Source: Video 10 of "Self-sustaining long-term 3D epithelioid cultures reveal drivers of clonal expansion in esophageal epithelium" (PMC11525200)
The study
The authors grow pieces of mouse oesophageal lining on permeable membrane inserts to make stratified epithelial sheets ("epithelioids"), and study how cells and their descendants behave in them during long culture without passaging.

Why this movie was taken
It is part of the lineage tracing. Cells from Rosa26-confetti/confetti mice were given Cre recombinase by adenovirus in culture, which switches on heritable fluorescent colours, passed on to descendants. A patch of one colour, arising from one cell or from neighbouring cells of the same colour, is called a single colour area. Whole wells were imaged about weekly with an Incucyte system (4x objective); this file shows one region at successive times. Green and red are confetti reporter signals; the paper does not say which fluorescent protein each displayed colour represents. Single panel, 4 frames; printed labels run from 4 weeks (first) to 8 weeks (last usable frame). The exact zero of this clock is unclear. Scale bar 1 mm.

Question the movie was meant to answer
How does the area covered by single-coloured patches behave over weeks of continuous culture?

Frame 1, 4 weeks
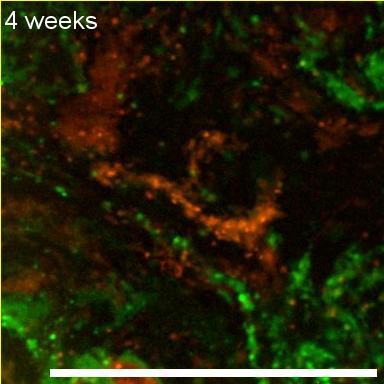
The tissue is a stratified sheet of mouse oesophageal keratinocytes. In such epithelium, progenitors in the basal layer divide, and some daughters stop cycling, move upward, flatten and are shed. In the living oesophagus, loss and replacement are balanced across the population, so some lineages expand by chance while others disappear. Cre has rearranged the confetti locus in these cells, and each descendant inherits its ancestor's reporter, so a patch's area records how well that lineage, or a group of like-labelled neighbours, holds basal territory. The experiment asks whether patches grow, shrink or persist over weeks without passaging.

At 4 weeks the sheet is already a mosaic of multicellular patches. One lineage forms a branched band about 0.6 mm long, far too large for one keratinocyte, and cells carrying the other reporter form narrow files beside it and denser groups elsewhere. These elongated, ragged outlines suggest that cells have shifted or been drawn out as the sheet grew, though one frame cannot show this, and fusion of like-labelled neighbours could also lengthen a patch. Small isolated spots are probably single cells, tiny clones or shedding cells. Diffuse patches may include flattened suprabasal cells. Dark regions need not be empty: they probably hold unrecombined cells or cells with reporters not displayed here.

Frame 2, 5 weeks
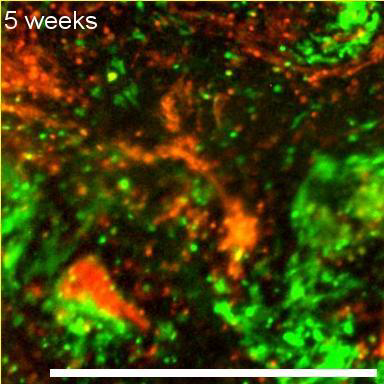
The branched lineage keeps its territory this week but redistributes it. Its labelled area has not fallen (about 0.03 mm² at 4 weeks, 0.04 mm² now, the later value inflated by a brighter, softer image), yet cells at its far end now form a compact knot about 0.12 mm wide. A short bridge of 25–30 µm, roughly half the former width, ties the knot to the remaining arm, which is still 40–60 µm thick. Cells probably crowded together at the knot while the bridge lost or displaced cells, though local division could contribute. This fits the earlier suggestion that cell movement draws patches out.

The dense wedge beside a differently labelled group looks new, but a pair with both labels was cut off by the edge of the field in the previous frame. It may have been carried into view by about 0.2–0.3 mm, but its two labels were arranged the other way round, so identity is uncertain and weekly sampling cannot separate drift from clonal growth. A diffuse patch on the other side of the branched lineage has probably shifted about 0.2 mm toward the field edge, away from the centre, so neighbouring regions may not have moved together.

Rounded single spots, perhaps differentiating or shedding cells, stand out more, but mostly because signal is brighter nearly everywhere. Neither their number nor brightness shows expansion.

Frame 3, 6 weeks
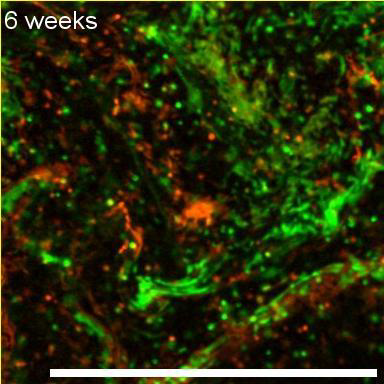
The branched lineage loses most of its labelled territory this week. Its arm has probably gone: a compact knot, likely the one seen at 5 weeks because it has the same balance of the two signals, survives about 0.15 mm away, with only a broken trail of small spots where the bridge would have been. The knot itself covers only about a third of its 5-week area, and the connected patch as a whole has fallen from about 0.04 to 0.009 mm². Basal cells of this lineage were therefore lost faster than they were replaced, or scattered among unlabelled neighbours; differentiation with shedding, and dispersal, would both give this picture.

Beyond the knot and below it, differently labelled cells lie in long, near-parallel strands where clumps lay at 5 weeks. Stretching of the sheet along a common direction could produce them, although folding could look similar, and the labelled cells as a whole are no more aligned than before. No common displacement links this field to the previous one, so flow is a guess.

The dense wedge and its partner are no longer recognisable. They may be the thin curved pair now at the edge of the field, but displacement, thinning and loss cannot be told apart at weekly intervals. A diffuse patch giving both signals lies near the far edge. Sharper focus may trim diffuse patches, but does not explain the knot's shrinkage.

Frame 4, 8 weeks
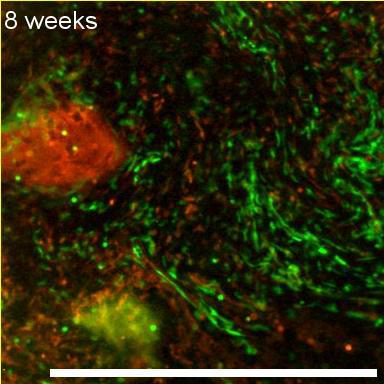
Over two weeks the branched lineage has lost its last recognisable territory. No compact group with its balance of signals remains where the knot lay or elsewhere in the field, so its persistence was temporary here, ended by differentiation and shedding, dispersal or displacement out of view.

A different patch now forms a large coherent territory. It is at least 0.38 by 0.25 mm (about 0.07–0.08 mm²), cut off by the field edge, and lies near the thin curved pair seen at 6 weeks. If it descends from the similarly labelled member of that pair, its area rose roughly tenfold, requiring three or four net doublings at constant cell density. Oesophageal progenitors in mice divide about 2.9 times a week (PMC7080751), so this is possible only if most daughters kept dividing. It could equally have drifted in from outside the field, or include flattened suprabasal cells, so growth is not established.

Most other labelled cells now lie singly or in fine files that curve across the field. They are modestly better aligned than at 6 weeks, and the thick strands may have frayed into them by shear and mixing, though sharper focus also resolves finer cells. A diffuse patch giving both signals at similar strength lies near the lower field edge; the one seen at 6 weeks was about 0.8 mm away. It may be overlapping layers, or one lineage carrying two reporters, which homozygous confetti cells allow (PMC6900974).

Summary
Keratinocytes in this epithelioid renew a stratified sheet: basal progenitors divide, while differentiating daughters rise and are shed. Inherited confetti reporters make each patch a record of one lineage, or of merged like-labelled neighbours. At 4 weeks the sheet was already a mosaic, including a branched band about 0.6 mm long. By 5 weeks that band had gathered cells into a compact knot joined by a narrow bridge, with no loss of area. By 6 weeks only a broken trail and a knot of about a third its former area remained, and by 8 weeks the lineage was unrecognisable. Meanwhile a dense wedge lay beside a differently labelled group at 5 weeks, and a large coherent patch and one giving both signals were present at 8, among fine, curved files. Cell movement probably reshaped the patches alongside division and loss, but weekly images resolve none of these. No common displacement links the 5-, 6- and 8-week fields, so most identities between frames are inferred.

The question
In this field the best-followed patch shrinks and is lost. The branched lineage covers about 0.03 mm² at 4 weeks, 0.04 at 5 (a brighter, softer image) and 0.009 at 6, with the same balance of signals each time, and no such patch is found at 8. By contrast, a patch of at least 0.38 by 0.25 mm is present at 8 weeks, though its ancestry is uncertain and the field edge cuts it off. Individual patches therefore need not hold a steady area. Overall labelled area shows no steady trend once contrast is normalised: each reporter covers roughly 13–24% of the field, highest in the softer 5-week image. A steady average, as balanced replacement would predict, is neither shown nor excluded. Other recordings from the study show both outcomes: in Supplementary Video 11 compact patches also disappear by 8 weeks, while in Video 7 large patches about treble or quadruple between 6 and 9 weeks. Whole-well measurements of many patches are needed.

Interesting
First, the branched lineage gathers into a knot before it is lost. Crowding may precede differentiation, or surrounding cells may have squeezed it from its territory. Confidence in the shrinkage is good, in the cause low. Daily imaging with nuclear labels and KRT14/KRT4 staining would separate shedding from dispersal.

Second, the wedge and the 8-week patch have compact, fairly smooth outlines and a similar reporter signal, while most lineages are frayed. They could be one lineage, but a tenfold rise from the curved pair in two weeks would outpace the expanding patches in Video 7, so drift into view is a serious alternative. Their cells may cohere more strongly or grow faster, or may be suprabasal tissue. Confocal sections with KRT14, KRT4 and EdU would help. Opposite labels beside them at several times may be chance, since both reporters are common, and the 4-week pair is arranged the other way round.

Third, labelled cells lie in finer files by 8 weeks. Alignment rises only modestly from 6 to 8 weeks and not steadily across the movie, so collective flow is possible but unproven; if real, it would make patch shape a poor guide to division. Live nuclear tracking, with and without myosin inhibition, would test it.

